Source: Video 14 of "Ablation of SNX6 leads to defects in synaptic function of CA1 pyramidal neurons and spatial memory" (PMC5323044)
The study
The authors use mice lacking SNX6 in the central nervous system, and neurons cultured from them, to ask what this protein does in neurons. Part of the work follows Homer1b/c, a scaffold protein of the postsynaptic density, in the dendritic shaft and in dendritic spines.

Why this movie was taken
It belongs to live imaging of how Homer1c behaves in the shaft and spines. A cultured wild-type (Snx6+/+) mouse hippocampal neuron co-expresses EGFP (green, fills the cell and shows its shape) and mCherry-Homer1c (red). Live TIRF microscopy at 37°C, 2 frames per second; the printed clock runs from 0 to 99 s. Three stacked panels show the same field: merge (top), EGFP (middle), mCherry-Homer1c (bottom). White lines drawn by the authors outline the shaft and spines; white arrowheads, also added by them, mark positions of interest. Scale bar 1 µm.

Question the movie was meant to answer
Do Homer1c-labelled structures in this stretch of dendrite move, and if so, where do they go relative to the shaft and spines?

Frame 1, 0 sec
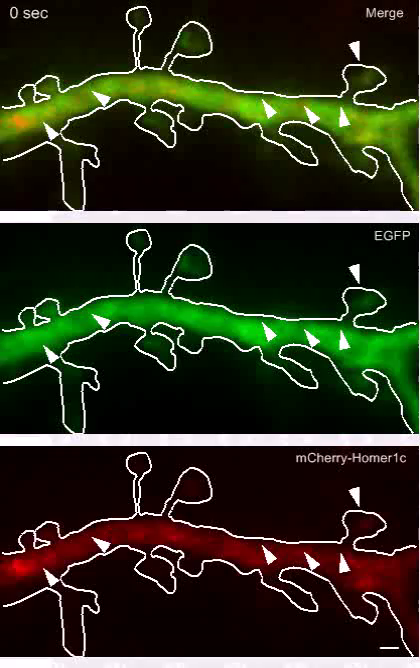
This stretch of hippocampal dendrite is a microtubule-rich shaft bearing spines, the small actin-filled protrusions that usually receive excitatory synapses. Homer1c is a scaffold of the postsynaptic density: from other work, it forms tetramers through its coiled-coil tail, while its EVH1 domain binds Shank, group I mGluRs and IP3 receptors, linking surface receptors to the deeper scaffold and to calcium stores. Spines must be supplied with Homer1c from the shaft, by diffusion and trapping or by motor-driven transport. SNX6 is known to bind the dynactin subunit p150Glued, a partner of dynein, so transport is a reasonable suspect. This wild-type cell shows the normal behaviour.

At the start, EGFP fills a continuous shaft that widens at a branch point, with thin-necked, bulbous and stubby spines along it. mCherry-Homer1c is spread through the shaft with uneven, brighter patches, the strongest beside a pair of small spines at the end away from the branch. Spine heads, including the marked one, carry little signal of either marker. Because EGFP is faint there too, small volume or distance from the TIRF field may explain this, so it does not show that spines lack Homer1c. One frame cannot tell whether the patches are mobile carriers, anchored clusters or local thickness; their movement relative to EGFP will.

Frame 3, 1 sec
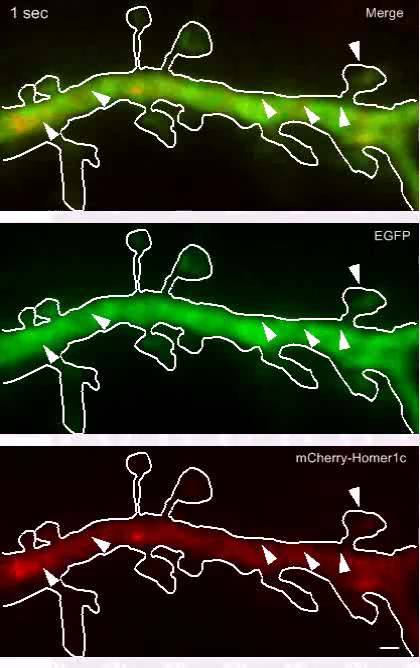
Homer1c in the shaft is already changing on a sub-second timescale, so at least part of it is not a fixed lattice. Within the first half second or so, a compact mCherry-Homer1c spot appears in the shaft just below the base of the thin-necked spine, where there had been only diffuse signal between two faint patches. It then stays in place to the end of the interval. EGFP there barely changes, so local thickening of the dendrite is an unlikely cause.

The spot could be a Homer1c assembly carried along the shaft that has paused, or one that rose from deeper cytoplasm into the thin TIRF layer. No path links it to either earlier patch, so motor transport is still only a guess. The strong patch beside the paired spines stays; it looks broader, but these first images are coarsely compressed, so that is no evidence of clusters separating. No Homer1c is seen entering a spine, and spine shapes hold steady.

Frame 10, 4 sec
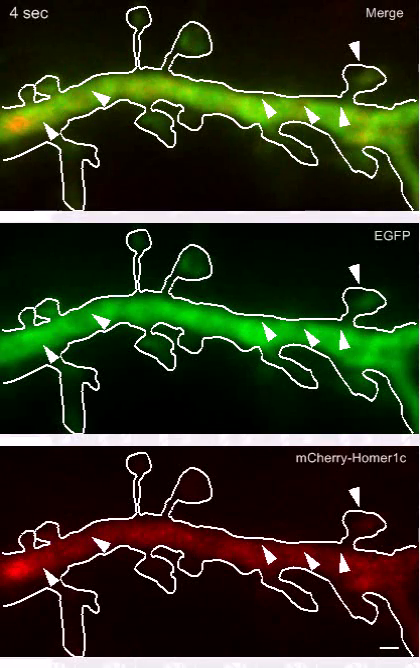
The Homer1c assembly below the thin-necked spine was only a brief visitor. By 2 s its compact mCherry-Homer1c spot is gone, leaving weak, mottled signal in that stretch of shaft, and no spot can be followed from there along the shaft or into the spine neck. EGFP is nearly unchanged, so the dendrite itself did not pull away. The assembly probably moved deeper, out of the thin TIRF layer, though dispersal or a fast run between frames is also possible. Another faint spot shows for one second at 3 s, about 2.5 µm from the bright pool toward the branch, and is equally untraceable.

Homer1c beside the paired spines behaves differently. Its patch persists, then becomes more compact and brighter by 3–4 s without a matching rise in EGFP, so Homer1c is enriched there beyond local volume. Clusters may be regrouping or shifting in depth, perhaps held by a scaffold or membrane. This patch shows no net travel along the shaft yet, and the spine heads stay faint.

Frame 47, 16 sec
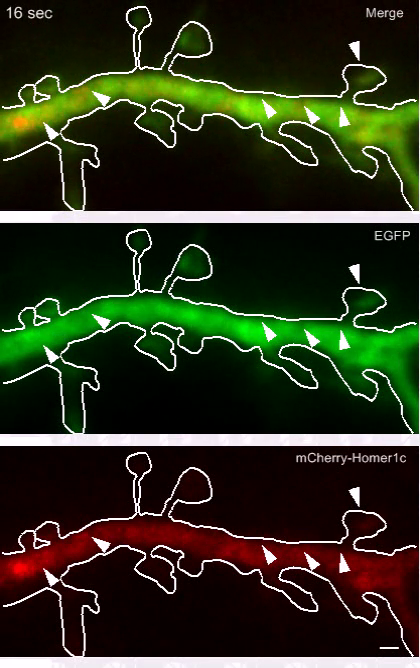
A Homer1c assembly leaves the cluster beside the paired spines and travels along the shaft toward the branch, the first directed movement here. From 9 to 11 s the mCherry-Homer1c patch stretches step by step toward the branch. At 12 s a separate spot, drawn out along its path, lies about 2 µm farther on, while a dimmer patch stays behind. At 13 s it reaches the shaft edge at the next marked position, having covered about 2.8 µm in 2 s. There it pauses, slipping back about 0.8 µm by 15 s and partly recovering; it is weaker but still visible at 16 s. EGFP shows no matching moving swelling.

Roughly 1.4 µm/s in one direction, then a pause with a small reversal, fits motor-driven transport on microtubules better than diffusion of so large an assembly. The reversal may reflect opposing motors or a partial hold. Dendritic microtubules have mixed polarity, so direction does not reveal whether dynein or a kinesin is pulling. The patch left behind is compact again, so the cluster may both hold and release Homer1c.

A separate bright spot at 7–8 s, about 3 µm from the cluster, appears and fades before this departure, without a visible path. No assembly enters a spine.

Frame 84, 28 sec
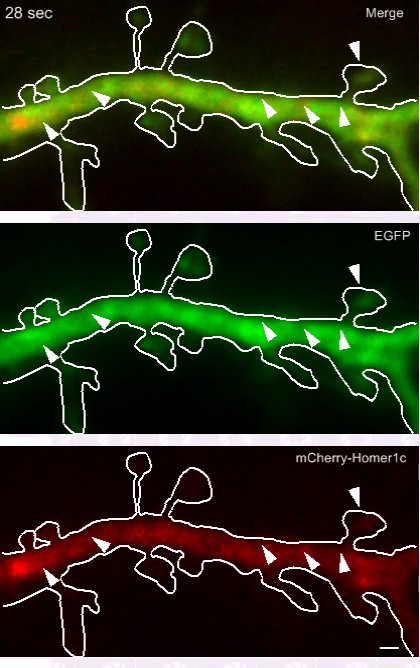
The Homer1c assembly that paused after leaving the cluster sets off again and reaches the base of the marked spine, so this is probably one carrier making a long, interrupted journey. Its mCherry-Homer1c spot leaves the pause site at 17 s, passes below the thin-necked spine at 18 s and lies beyond it at 19 s. It is not resolved at 20 s, reappears as a broad patch at 21 s, and stands at the next marked position, mid-shaft, from 22 to 24 s. It then runs along the shaft edge facing the marked spine, faint at 25 s, clear at 26 s, and at 27 s is at that spine's base, where it remains as weaker signal at 28 s. EGFP shows no moving swelling.

The carrier covers about 9.5 µm between 16 and 22 s and 4.4 µm between 24 and 27 s, near 1.5 µm/s each time. Fast runs in one direction broken by pauses of a few seconds suit microtubule motors that stall and restart. The blurred stretches may be fast motion or dips in depth, and the gap at 20 s means identity across it is inferred. It passes several spines without visibly entering them.

The cluster beside the paired spines stays put, its brightness fluctuating, so a retained pool coexists with mobile Homer1c.

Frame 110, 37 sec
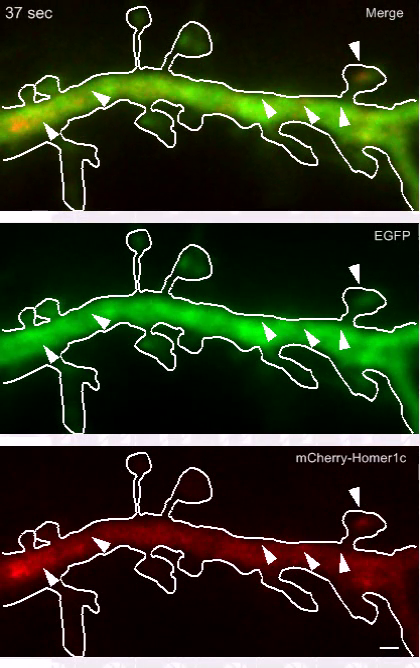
Homer1c passes from the shaft through the neck into the head of the marked spine, the first visible delivery in this movie. The mCherry-Homer1c signal at the spine base fades after 27 s as signal rises in turn in the neck, most clearly at 30 s, and in the part of the head next to the neck from 30 to 34 s. It then leaves that part as a compact spot forms deeper in the head at 36–37 s. EGFP in the head changes by about a tenth or less, so neither swelling nor movement of the spine toward the coverslip explains this ordered shift.

The carrier that ran to this spine's base is therefore the likely source, though its signal is faint and spread out in the neck, so whether one intact assembly passes is uncertain. The trip of about 1.7 µm takes nearly ten seconds, far slower than the runs along the shaft. That change of pace would fit a hand-over at the spine base from microtubule motors to myosin on actin, or hindered movement through the neck. In other work, cargo can also ride microtubules that briefly enter spines (PMC5411814). The movie does not identify the motor.

The cluster beside the paired spines fluctuates but remains, so the supply in the shaft is not exhausted.

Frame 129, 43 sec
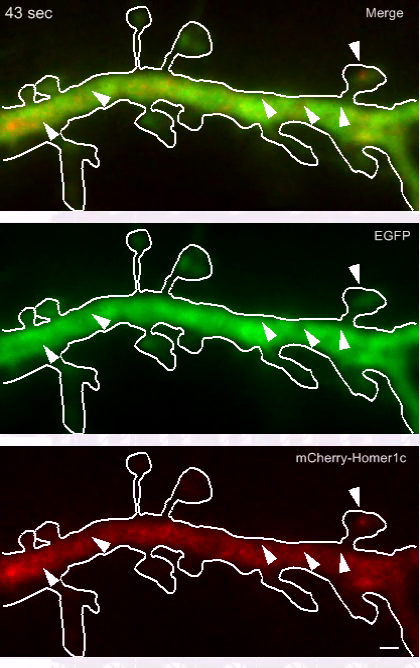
Homer1c that accumulated in the marked spine is being retained. Its compact mCherry-Homer1c spot stays within the same part of the head from 37 to 43 s, varying slightly in brightness and looking a little smaller by the end, with no visible return to the neck. At each stop in the shaft the carrier paused only two to four seconds, so this longer stay suggests capture, probably by binding partners such as Shank in the postsynaptic density or by the head's actin network. No synaptic marker is present and six seconds is short, so stable incorporation is not shown.

The cluster beside the paired spines is bright until about 40 s, then becomes dimmer and more diffuse, while EGFP changes little. Faint Homer1c patches flicker in the shaft just beyond it at 39–40 s, but none can be followed as a departing carrier. Loosening of the cluster or a shift in depth would explain this as well as export. No further assembly is seen reaching a spine.

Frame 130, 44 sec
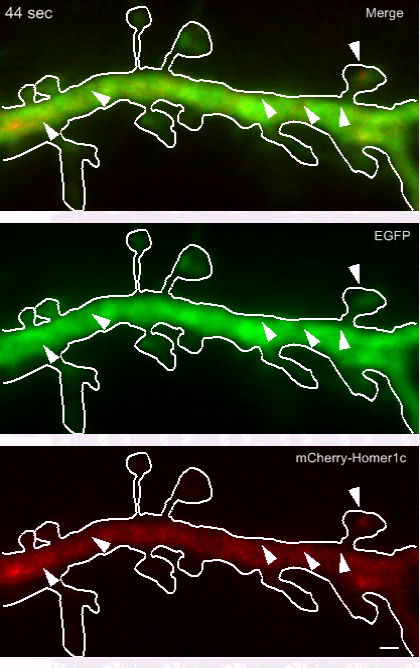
Homer1c shows no transport step in this second. The mCherry-Homer1c signal drops by about a tenth at once in the shaft, the branch point, the cluster beside the paired spines and the marked spine's head, while EGFP rises slightly. Assemblies spread over such a distance would not all lose Homer1c together, so brightness or focus of that channel is a likelier cause than small assemblies moving in depth or exchanging with a diffuse pool. No carrier can be followed away from the cluster, which keeps a compact core.

In the marked spine, the Homer1c spot holds the same place in the head. That adds a little to the case for capture there, though what holds it remains unidentified.

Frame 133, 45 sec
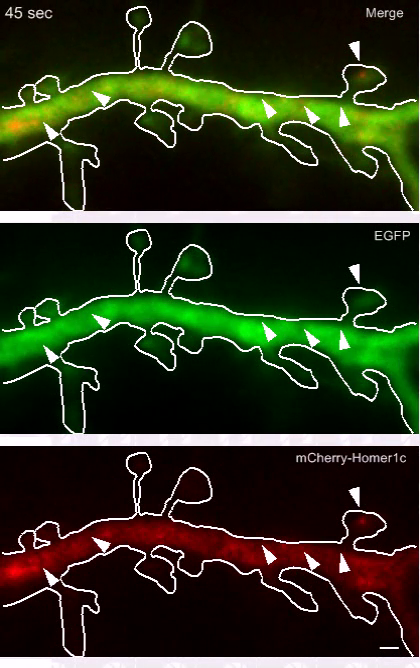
Homer1c shows no clear transport step in this second. The shaft's mCherry-Homer1c becomes brighter and more mottled all at once, from the cluster beside the paired spines to the branch, and the spot in the marked spine sharpens at the same moment. Independent assemblies would not be expected to regroup in step over such a distance, so this is more likely video encoding or focus than clustering.

A faint Homer1c spot is now visible at the shaft edge near the mark where the carrier first paused, between the cluster and the thin-necked spine. It could be a new assembly leaving the cluster, but without a path between them it remains only a candidate. A second spot shows in the stretch of shaft approaching the marked spine, equally without a path to it.

The cluster keeps its core, and Homer1c in the marked spine stays in the same part of the head, still consistent with retention.

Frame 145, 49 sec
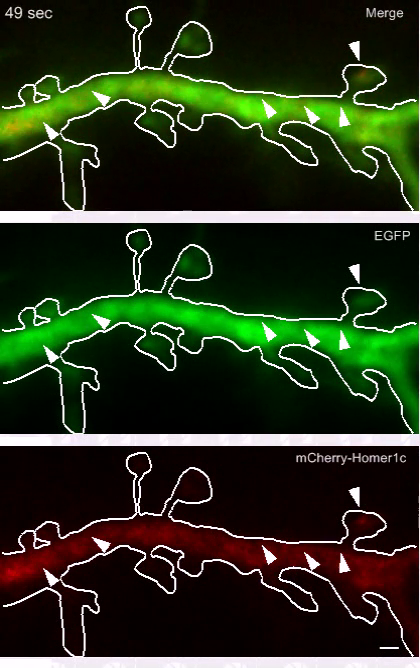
Homer1c makes no visible transport step in the shaft over these four seconds. The faint spot at the shaft edge, which I had suggested might be a new carrier, merges into diffuse mCherry-Homer1c by about 46–47 s without advancing, so this interval does not support a departure from the cluster.

The cluster beside the paired spines keeps a compact core until about 48 s, then becomes dimmer and patchier at 49 s. The shaft's mCherry-Homer1c also drops by about 15% in that one second, too fast and uniform for bleaching or transport, while EGFP holds steady, so brightness or focus of that channel contributes. The cluster loses nearly twice as much as its surroundings, which could mean partial loosening or a move deeper. Its dimming at 42–44 s was followed by recovery, so this need not be lasting loss.

In the marked spine, Homer1c becomes fainter and more spread out from about 47 s but stays within the head, with no signal seen returning through the neck. Retention there now exceeds ten seconds, though the assembly may be loosening or shifting in depth rather than rigidly anchored.

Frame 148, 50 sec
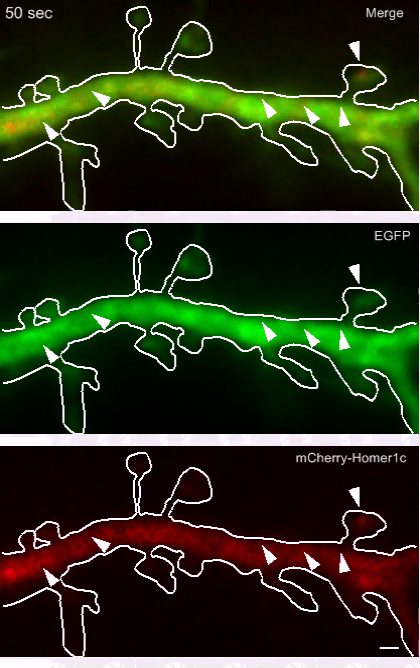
Homer1c makes no visible transport step in this second. The mCherry-Homer1c signal stays dim and smooth until just before 50 s. It then becomes brighter and more grainy all at once, from the cluster beside the paired spines to the branch point, while EGFP barely changes. As at 45 s, such a synchronous step over the whole field suggests video encoding or focus rather than assemblies forming together, so the patch near the branch should not be counted as a new arrival.

The cluster recovers only part of its brightness, although the shaft around it recovers fully, and its core now sits about half a micrometre nearer the end of the field away from the branch. Part of the change at 49 s was therefore probably real: Homer1c there loosened, shifted in depth or began to move out of view. Homer1c in the marked spine keeps its place in the head, with none seen in the neck, which favours continued retention over gradual escape.

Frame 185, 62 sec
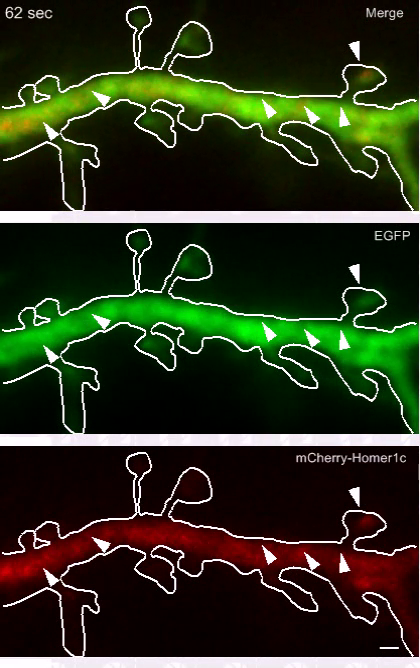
Homer1c in the marked spine is still held there, about 25 s after it first formed a compact spot. The mCherry-Homer1c signal stays in the head throughout, becomes somewhat more elongated, and is at least as bright at 62 s as at 50 s. None is seen in the neck. This strengthens the case for capture by the postsynaptic density or head actin, and makes the fading at 47–49 s unlikely to have been escape. The small change in shape could reflect rearrangement of the assembly or of the actin around it.

The cluster beside the paired spines loses its single bright core within a second or two and becomes several weaker patches spread over about 2 µm of shaft, while EGFP hardly changes. The mCherry-Homer1c level elsewhere in the shaft is undiminished, so bleaching does not explain this; the cluster has probably loosened or partly shifted in depth or out of view. No carrier can be followed toward the branch.

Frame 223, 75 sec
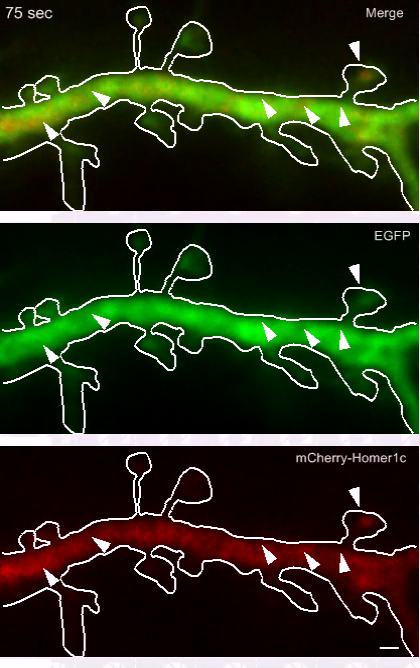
Homer1c in the marked spine remains captured, now almost 40 s after it first formed a compact spot. The mCherry-Homer1c stays in the same part of the head throughout and is rounder again at 75 s, so the elongation at 62 s was probably a passing fluctuation rather than lasting rearrangement. None is seen in the neck. The spot holds its brightness, as does the shaft within its usual fluctuation, so there is little sign of mCherry bleaching. Such persistence favours binding to a scaffold over free diffusion, although slow exchange of individual molecules within the spot would go unseen.

The Homer1c pool beside the paired spines does not regain a single bright core in this interval. Its weak patches flicker but stay in that stretch of shaft, so loosening or a shift in depth has persisted so far without emptying it. No carrier can be followed toward the branch or into another spine, so directed runs seem to be occasional events here, with most shaft Homer1c showing no resolvable transport.

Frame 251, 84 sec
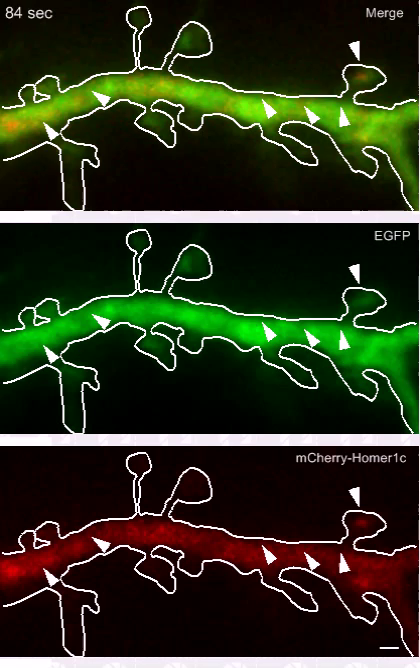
Homer1c in the marked spine stays captured, now more than 45 s after it first formed a compact spot. The mCherry-Homer1c keeps its place in the head through every moment from 75 to 84 s, only becoming slightly flatter at the end, and none appears in the neck. EGFP in the head is nearly steady, so the spine itself is not changing, and binding to a postsynaptic or actin scaffold remains the likeliest reason for the retention.

The Homer1c pool beside the paired spines fluctuates without leaving. Its patches blur by 78–79 s, then a brighter, more compact one builds over the next few seconds and stands out by 84 s, nearer the end of the shaft away from the branch. The rest of the shaft keeps the same level, so this is probably local: reversible regrouping, or Homer1c shifting back in depth or into view. No carrier can be followed along the shaft or into another spine.

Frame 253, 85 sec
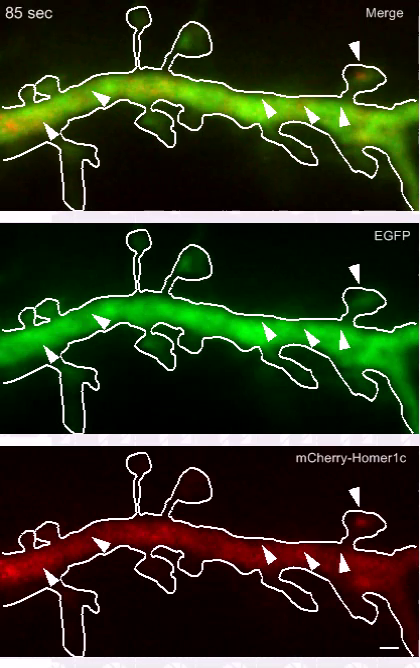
Homer1c makes no resolvable transport step in this second. The shaft pool beside the paired spines holds its level, and looks less distinct by 85 s only because the surrounding shaft brightens. Both markers rise by a few per cent along the shaft, and a weak mCherry-Homer1c patch near the branch point smooths out at the same moment, with no carrier seen leaving either place. Because these distant regions change together, encoding or focus is a likelier cause than coordinated release of Homer1c. The regrouping suggested at 84 s therefore still stands.

Homer1c in the marked spine keeps its place in the head, with none visible in the neck. Its persistence while shaft patches come and go still favours binding to a local scaffold, but one more second adds little to that case.

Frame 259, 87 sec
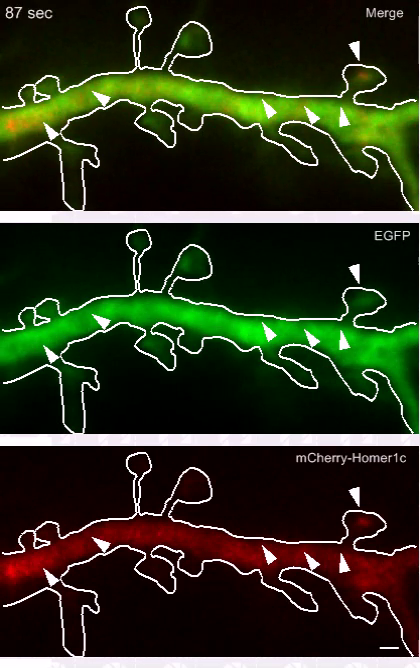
Homer1c makes no resolvable transport step in these two seconds. The pool beside the paired spines persists in the same stretch of shaft, its mCherry-Homer1c slightly stronger by 87 s although the rest of the shaft dims a little, while the mottled patches below the thin-necked spine smooth out from about 86 s. No carrier links the two regions, so this is no evidence of Homer1c moving from one to the other. The slow gain beside the paired spines continues the regrouping seen to 84 s, through local rearrangement or depth shifts, and is not what steady export would give.

Homer1c in the marked spine is still held in the head about 50 s after it formed a compact spot. It looks a little softer and flatter from 86 s, but none appears in the neck, so passing blur or a small shift within the head is likelier than release.

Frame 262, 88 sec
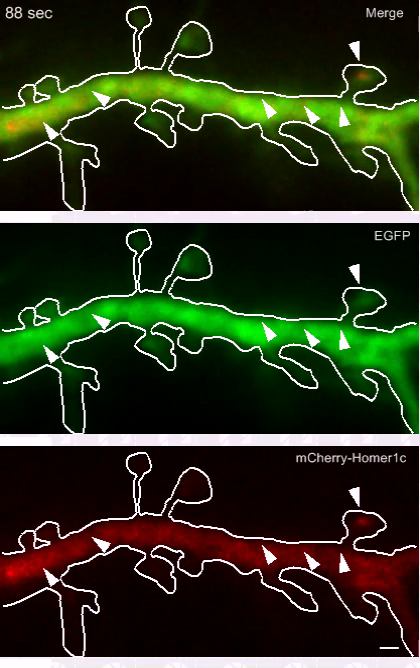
Homer1c makes no resolvable transport step in this second. The pool beside the paired spines looks slightly dimmer and more broken up just before 88 s, but the shaft's mCherry-Homer1c dips by the same few per cent, so the pool keeps the gain it had made and no carrier leaves toward the branch. EGFP does not fall with it, so the dendrite itself has not pulled away.

Homer1c in the marked spine becomes compact and distinct again at the same place in the head, and none appears in the neck. This supports the reading that its softening from 86 s was blur or a slight shift in depth, not release. The spot sharpens as the shaft dims, but with no path between these distant sites, the two changes are not evidence of transfer. Homer1c is probably still bound to a scaffold in the head, while the shaft pool remains loosely organised.

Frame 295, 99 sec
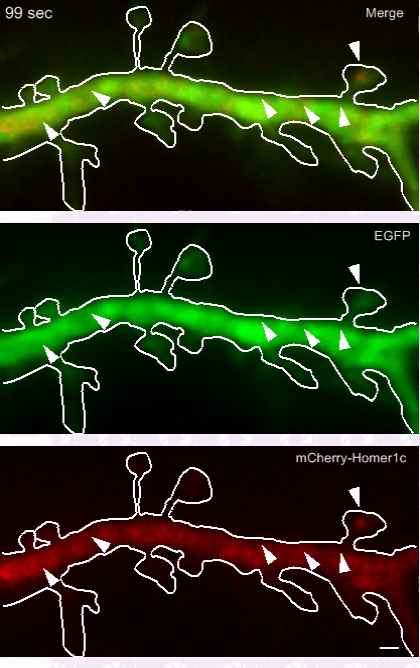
Homer1c stays captured in the marked spine to the end of the movie, just over a minute after it first formed a compact spot. The mCherry-Homer1c becomes rounder and dims by about a fifth from its peak at 88–90 s to 95–99 s, but keeps its place in the head, with none seen in the neck. The shaft signal holds its usual level, so bleaching is an unlikely cause; a small depth shift or slow exchange with unbound Homer1c would fit.

The pool beside the paired spines regains a compact bright core at 89–91 s, breaks into weaker patches by 93 s and partly recovers before fading again at 99 s, while EGFP barely changes. The pool therefore regroups or shifts in depth reversibly. No carrier is seen leaving it.

Overall, one Homer1c carrier probably left this pool, ran about 17 µm along the shaft in fast runs broken by pauses, and entered the marked spine through its neck, where a scaffold probably holds it. The motor and the binding partner remain unseen.

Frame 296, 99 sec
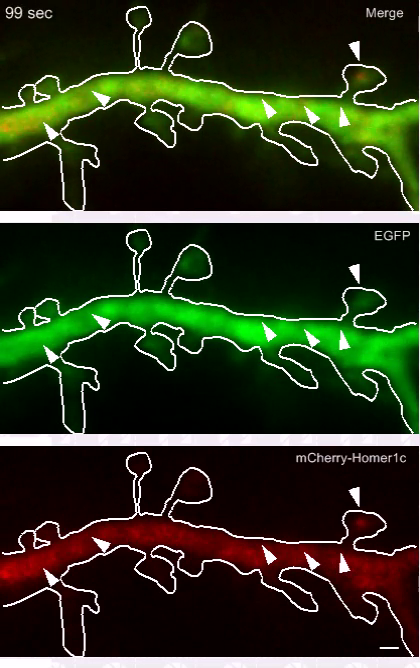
Homer1c shows no change here: the clock still reads 99 s, and the mCherry-Homer1c spot in the marked spine, the patches beside the paired spines and the EGFP-filled shaft all look the same as before. Even the rapid flicker that shaft Homer1c has shown throughout is absent, so this is most likely the last image repeated rather than a pause in the neuron. It therefore adds no time to the retention of Homer1c in the spine head and does not test whether the shaft pool would regroup again.

The movie ends with Homer1c still in the marked spine and a weaker, patchy pool in the shaft. The account of one carrier running along the shaft with pauses, passing slowly through the neck and then probably being captured in the head stands, with its motor unidentified.

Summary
Dendritic spines depend on the shaft for postsynaptic scaffold proteins such as Homer1c, which links receptors to the deeper scaffold. In this wild-type dendrite, Homer1c was spread through the shaft, with an enriched pool beside the paired spines. Between 9 and 12 s an assembly left that pool and moved toward the branch. It ran at about 1.5 µm/s, paused at 13–16 s with a small step back, ran on past the thin-necked spine, paused again at 22–24 s, and reached the base of the marked spine at 27 s, about 17 µm in all. Homer1c then appeared in the neck, most clearly at 30 s, in the near side of the head at 30–34 s, and as a compact spot in the head by 36–37 s, where it stayed to 99 s. EGFP changed little, which argues against spine swelling or movement of the dendrite. The shaft pool repeatedly dispersed and regrouped without vanishing. Motor-driven delivery followed by scaffold capture fits best, but the motor and the binding partner were not seen.

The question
The movie answers largely yes. A Homer1c structure moves along the shaft toward the branch in fast runs broken by pauses, passes several spines, and goes into the marked spine. That head gains more than half again in Homer1c while EGFP changes little, and no other spine visibly gains any. Two limits remain. The carrier is weak or blurred while moving and is not resolved at 20 s, so that one assembly made the whole journey is inferred, though places and times line up. In the neck it is faint and spread out, so it may not pass intact. Most shaft Homer1c shows no resolvable travel.

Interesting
1. The carrier runs near 1.5 µm/s in the shaft but takes nearly ten seconds over the last 1.7 µm from spine base to head. This may mark a hand-over from microtubules to spine actin, one of the entry routes known from other work (PMC5411814). The slowing is visible; its cause is a guess. Myosin inhibition or a microtubule marker in the same spine would test it.

2. Homer1c lasts about a minute in the marked head, whereas the carrier stopped for only two to four seconds at each pause in the shaft. This could mean capture by Shank or head actin. Retention is well supported, its cause is not. Photobleaching the spot would measure exchange, and co-imaging PSD-95, with Shank-binding mutants or latrunculin, would test what holds it.

3. The carrier passed other spines and entered only one, and in a companion movie of this study a shaft carrier enters none. Local activity might select recipients. Confidence is low, with one event. Calcium imaging or single-spine glutamate uncaging during Homer1c tracking could test this. The pool it left also lost its core after 48 s and rebuilt it by 89 s, perhaps a reversible holding site, although depth shifts or movement past the field edge could look the same.

